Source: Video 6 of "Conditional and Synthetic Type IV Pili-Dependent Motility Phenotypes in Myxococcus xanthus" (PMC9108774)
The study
M. xanthus has two ways of moving on surfaces: social (S) motility, powered by extension and retraction of type IV pili, and adventurous (A) motility, which uses a separate motor. The authors test what two genes, sglS and sglT, do in S-motility, using single and double mutants at different temperatures.

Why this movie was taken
It shows the double mutant, with sglS deleted and sglT disrupted by a kanamycin-resistance insertion, for comparison with the single mutants and parent strain. All are in an aglB1 background that lacks A-motility. Cells were grown at 24°C, spotted on a 0.5% agar pad (CTT medium, 2 mM CaCl2) and kept at 24°C for 5 h before filming. Single panel, unlabelled cells in transmitted light, no fluorescence, 60× objective. The caption gives about 30 min at 20 s intervals; the small printed clock appears to run from about 18 s to nearly 36 min. The printed scale bar is 50 µm (the caption for Video 1, to which this one refers, says 5 µm).

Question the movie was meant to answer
How, if at all, do individual cells of this strain move over the agar, and in what directions?

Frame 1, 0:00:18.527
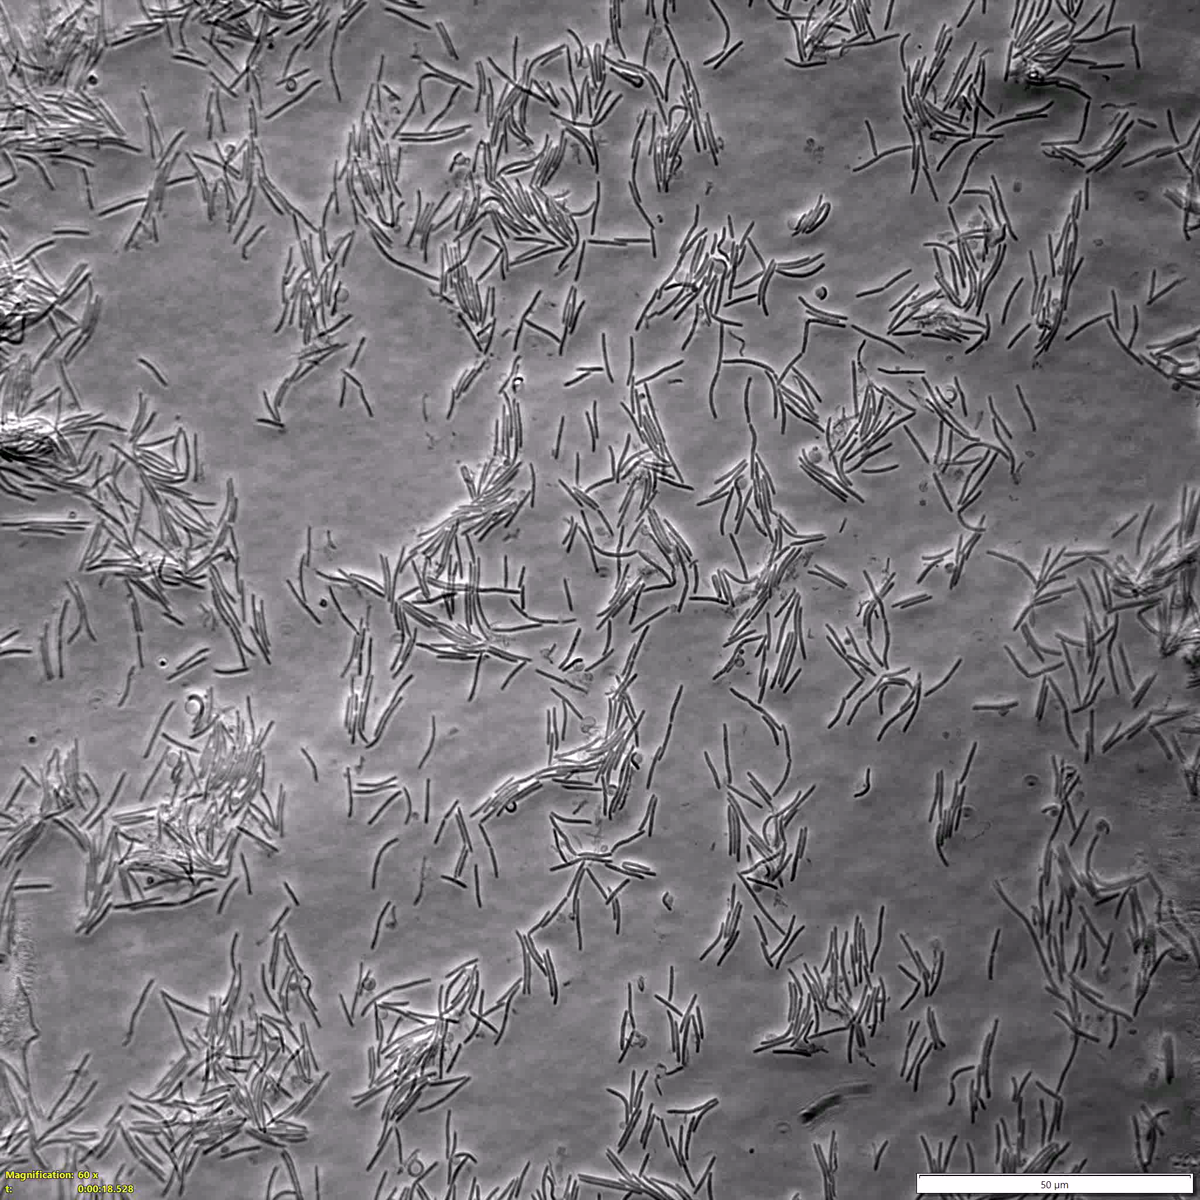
These are *Myxococcus xanthus* cells, flexible Gram-negative rods about 5-8 µm long here by the printed bar, which fits the species and supports 50 µm over 5 µm. In S-motility, type IV pili extend from the leading pole, stick to exopolysaccharide on neighbours or the surface, and retract by the PilT motor, hauling the cell forward. A cell reverses by moving the active pilus machinery to its other pole. Soft, moist agar favours this mode, and the aglB1 mutation removes A-motility, so sustained, directed travel along a cell's long axis would point to pili. The experiment asks whether such travel survives without functional sglS and sglT at 24°C; drift or growth would have to be told apart from it.

After 5 h on the pad, the cells lie in loose, patchy groups, many side by side or touching at their poles, with scattered single rods and bare agar between. The contacts suggest some cohesion, probably through exopolysaccharide or pili, but settling and the failure of daughter cells to separate widely could also produce them. Most rods look intact, and a few rounded bodies are probably damaged or wall-deficient cells. One frame cannot show whether any cell is moving or which pole leads.

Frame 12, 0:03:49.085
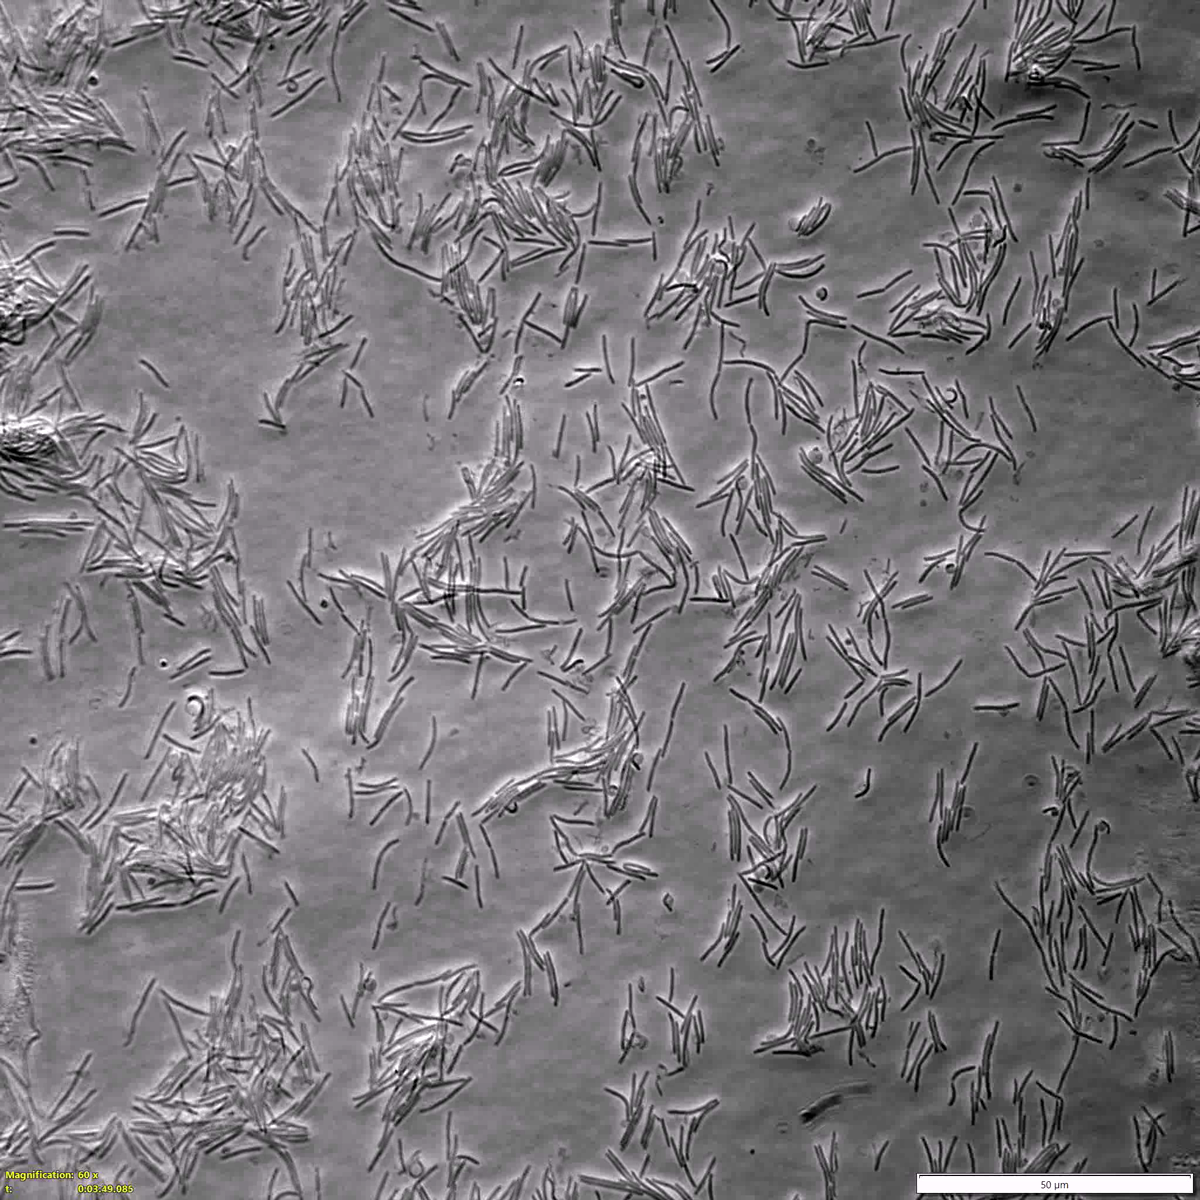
Most double-mutant cells are stalled, but a very few slide along their long axes beside neighbours, which suggests that pilus traction is rare rather than wholly absent. Over 3.5 minutes nearly all rods keep position and orientation, and no group sends out a stream of cells. On the upper left edge of a lower-left group, however, a long rod or end-to-end pair moves about 4 µm lengthwise until it meets the cell ahead. A rod above the topmost central group moves 2-3 µm out, back and out again, and a curved rod in an open chain right of centre begins to slip back along its neighbour.

These moves run at about a micrometre per minute or more, follow the cell axis and can reverse, while cells a few micrometres away stay fixed. Drift or a flowing fluid film would not pick out single cells in this way, and the aglB1 mutation blocks A-motility, so weak pilus pulls are the likeliest cause. The movers all lie against or just beside other cells, as S-motility usually requires, yet most touching cells stay still, so contact is not enough. Growth is too slow to register here.

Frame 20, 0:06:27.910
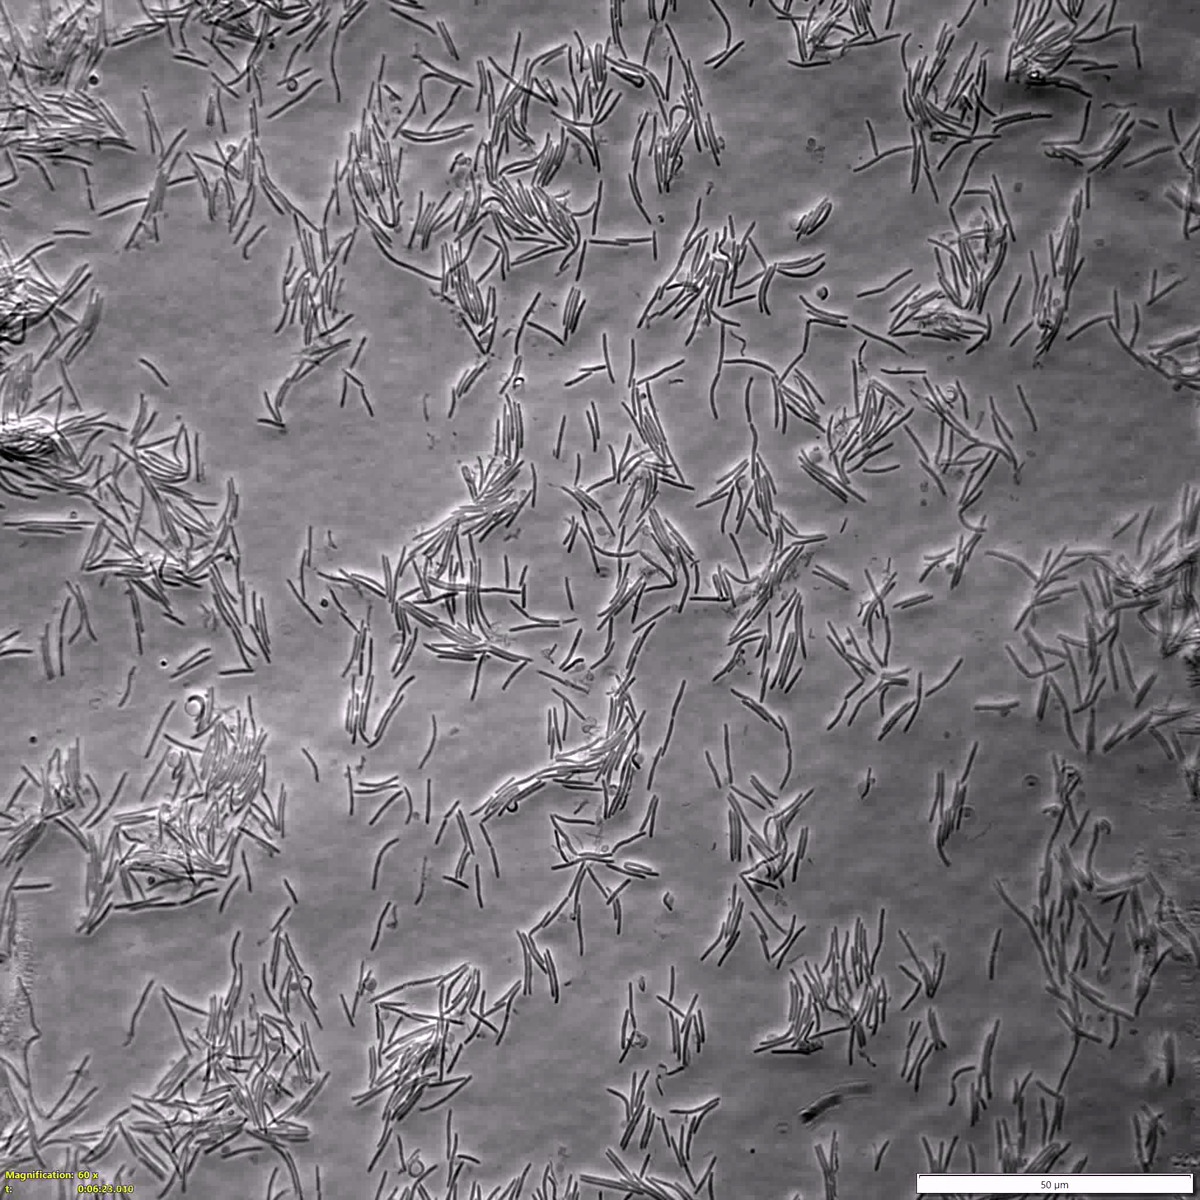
One isolated cell is breaking down while most of the double mutant stays stalled. The short, curved rod alone between the right-hand groups forms a pale bulge on its concave flank soon after 4:00 and a second, smaller one on the opposite side by about 4:50; it then straightens and loses contrast. This looks like envelope failure, with membrane or cytoplasm escaping through a weakened wall, so its new posture comes from collapse rather than a pull. Light damage, autolysis or an unhealthy strain could each be responsible.

Elsewhere, the few sliding cells continue and reverse. The rod above the topmost central group moves outward until a gap of a few micrometres opens behind it, then backs up about 4 µm to regain contact. The curved rod in the open chain slips a further 2-3 µm until it lies beside its neighbour. On the lower-left group's edge, the long rod stops and begins to return.

Movement in both directions along the cell axis suggests either that both poles can pull in turn or that pili reattach to different neighbours. It produces no spread: the groups neither tighten nor disperse, and almost all other rods hold their places.

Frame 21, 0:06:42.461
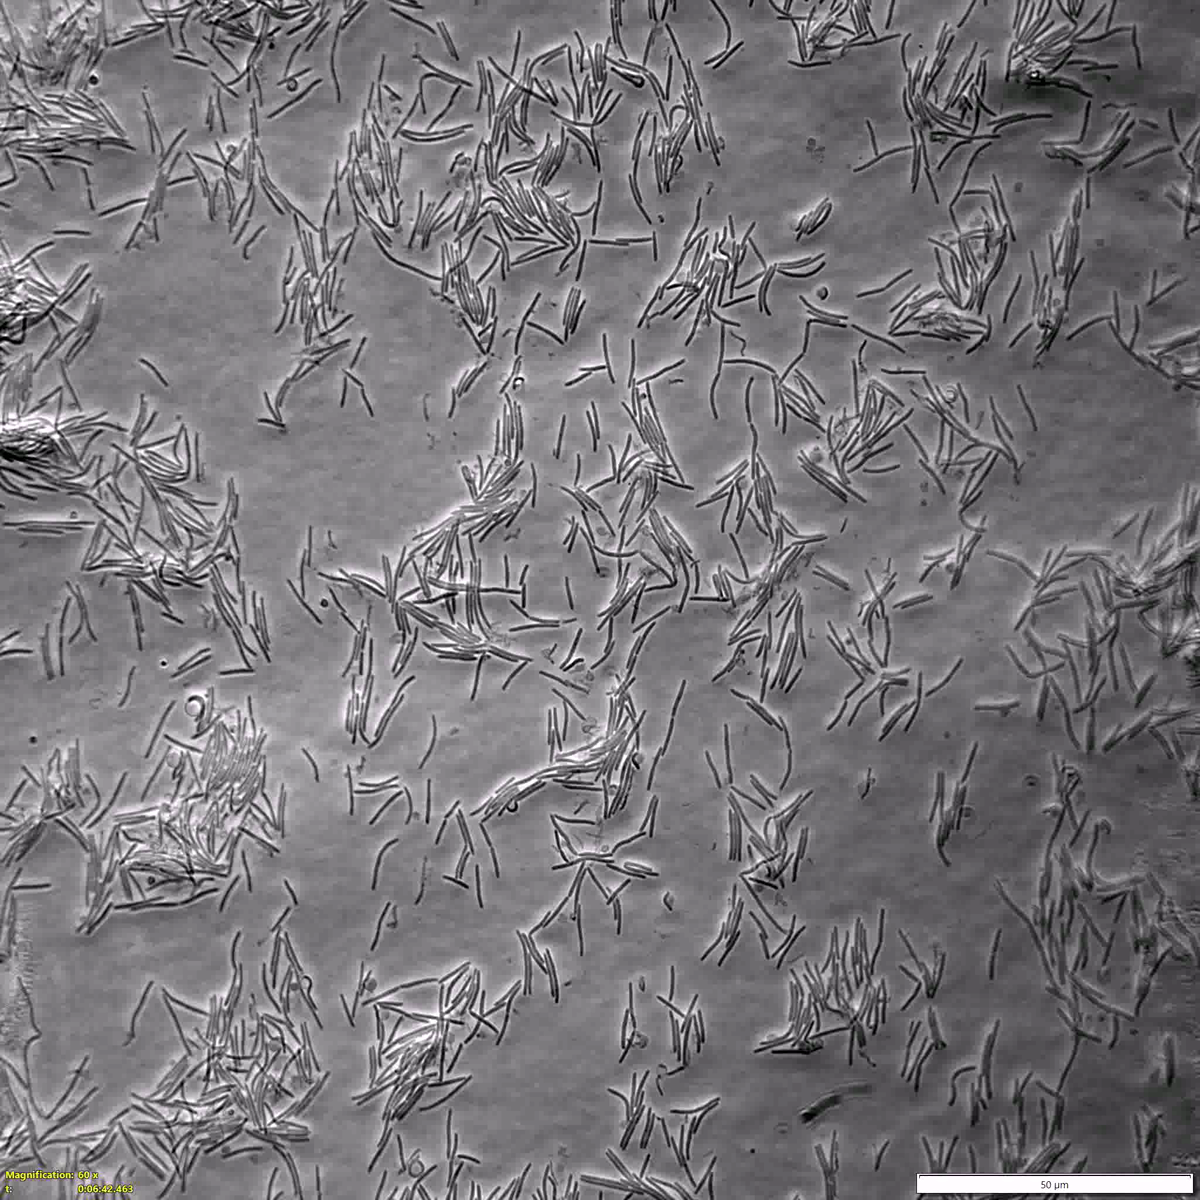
One double-mutant cell is moving fast enough to catch in 15 seconds: the long rod on the upper left edge of the lower-left group slides back along its axis by a little over a micrometre, opening a gap from the cell it had reached. That is roughly 5 µm per minute. Its neighbours, including cells that touch it, keep their places, so the movement belongs to this cell.

In other work, a single type IV pilus retracts at roughly a micrometre per second, so one or a few productive pulls could account for this step. The step therefore argues against a complete loss of pilus retraction, although no pilus is visible and a passive recoil remains possible. Lone rods, most pole-to-pole contacts and the splayed cells at group edges show no comparable displacement. The collapsed short cell between the right-hand groups also stays as it was. In this strain useful pulls, if that is what they are, seem to be rare events in a few cells.

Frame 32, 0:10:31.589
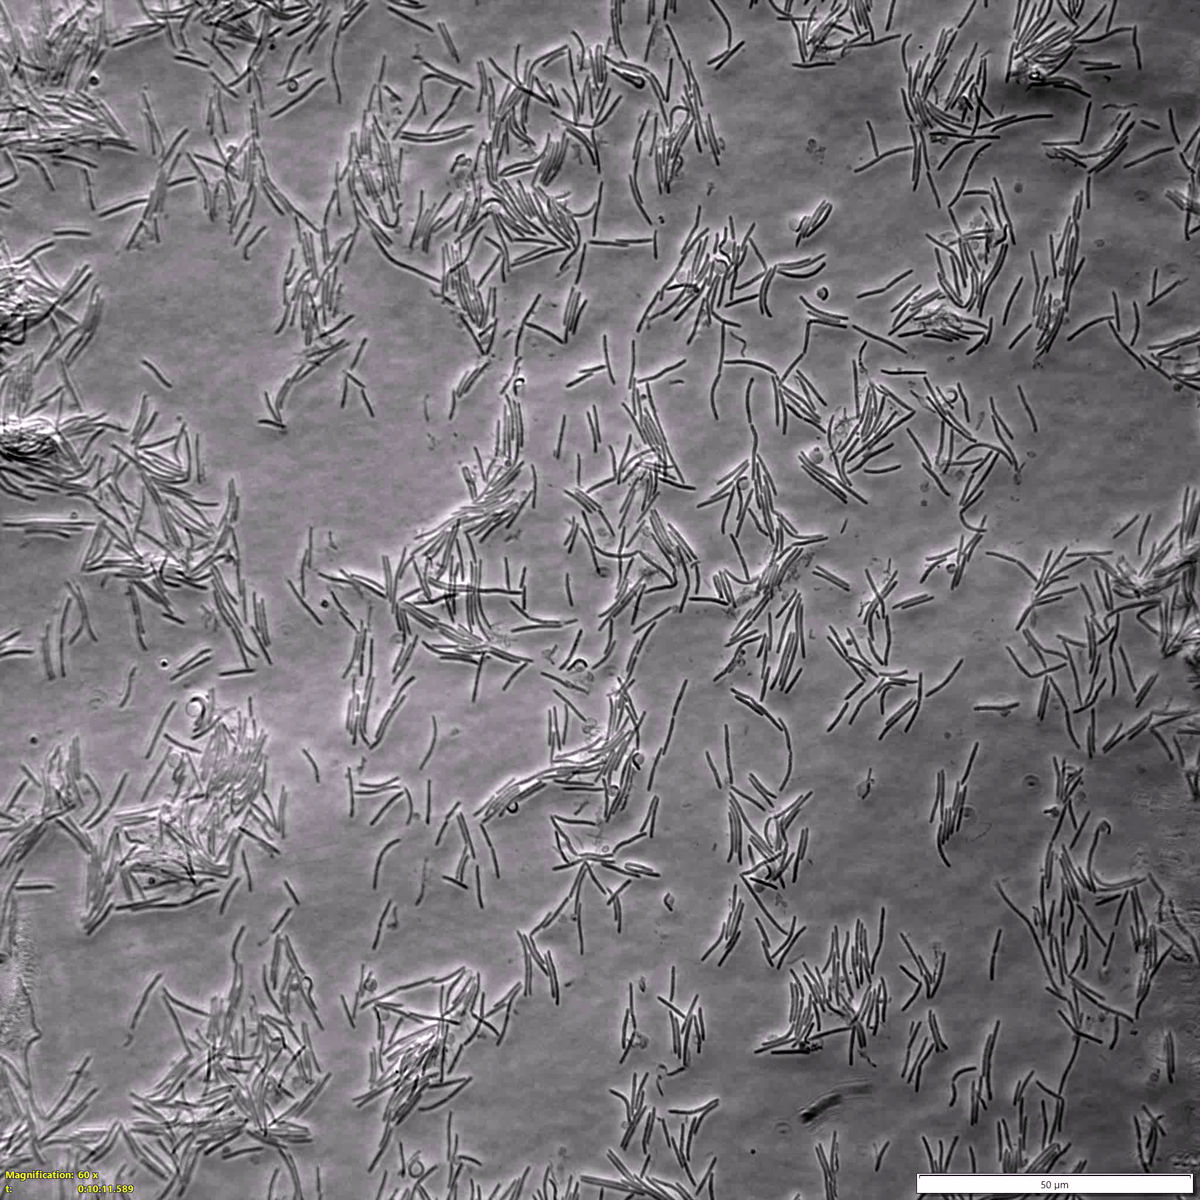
The double mutant remains almost entirely stalled through nearly four more minutes, but its few active cells show both movement and reversal. The rod above the topmost central group goes out into bare agar, then slides about 4 µm back into contact with the group in under a minute. The long rod at the lower-left edge completes its backward slide, pauses, and drifts forward again. The sliding rod in the open chain has now moved about 6 µm from its starting place, roughly one body length, keeping alongside its neighbour.

Reversals occur within minutes, so these cells are not simply stuck with one active pole; they move either way but cannot sustain a run. The outward rod's return across a gap of a few micrometres fits a pilus anchored on the group, although this label-free movie cannot show one.

A second cell is deforming, just below the central group: a short rod beside a rounded body curls round it into an arch between about 7:30 and 10:30. One-sided wall failure, with the cell contents bulging out on the inside of the bend, would explain this better than motility.

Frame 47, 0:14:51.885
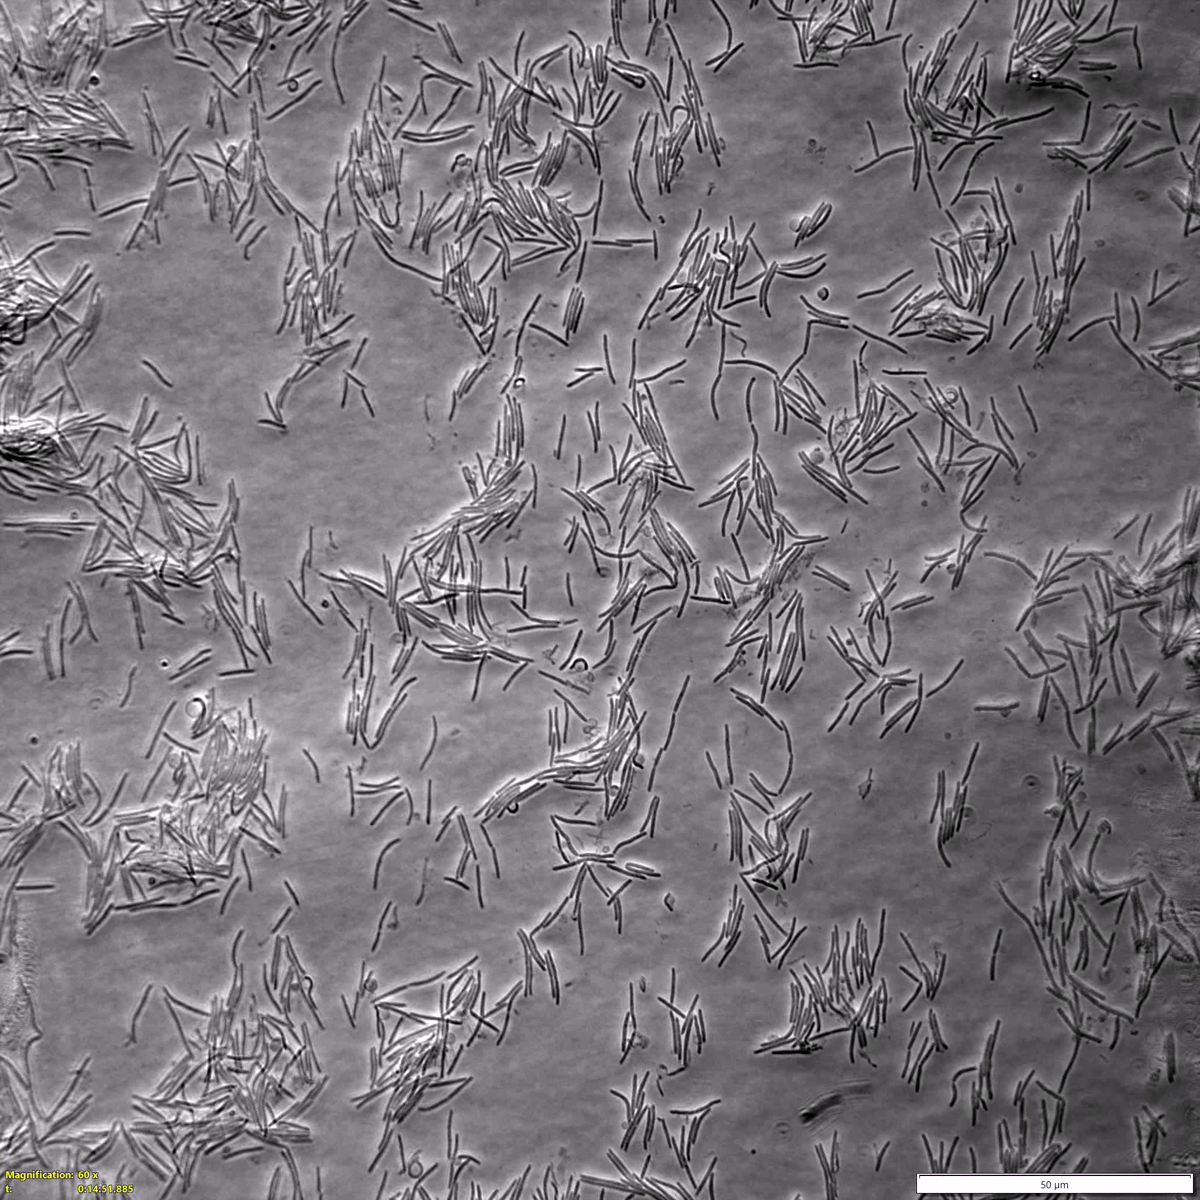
The double mutant still makes no net headway through more than four further minutes. Nearly all isolated rods, side-by-side pairs and pole-to-pole contacts keep their arrangement. The few active cells continue to shuttle: the rod above the topmost central group moves 3-4 µm out and back, and the long rod on the edge of the lower-left group slides about 2 µm forward. The sliding rod in the open chain makes small excursions but ends this interval close to where it began. These are axial moves rather than pivots, and each is undone or stops within about one cell length.

Motility here seems to fail in persistence and frequency more than in any fixed choice of direction. Probably either too few pili are working, or they detach and change sides before the cell can advance far. The arched cell below the central group bends further round its rounded body without travelling, as expected for envelope damage.

Growth would not show yet, since slow division at 24°C should lengthen a rod by only a few percent. This movie contains no motile control, so the parent strain on matching agar is needed to exclude an unfavourable pad, and the single mutants to show whether losing either gene alone is enough.

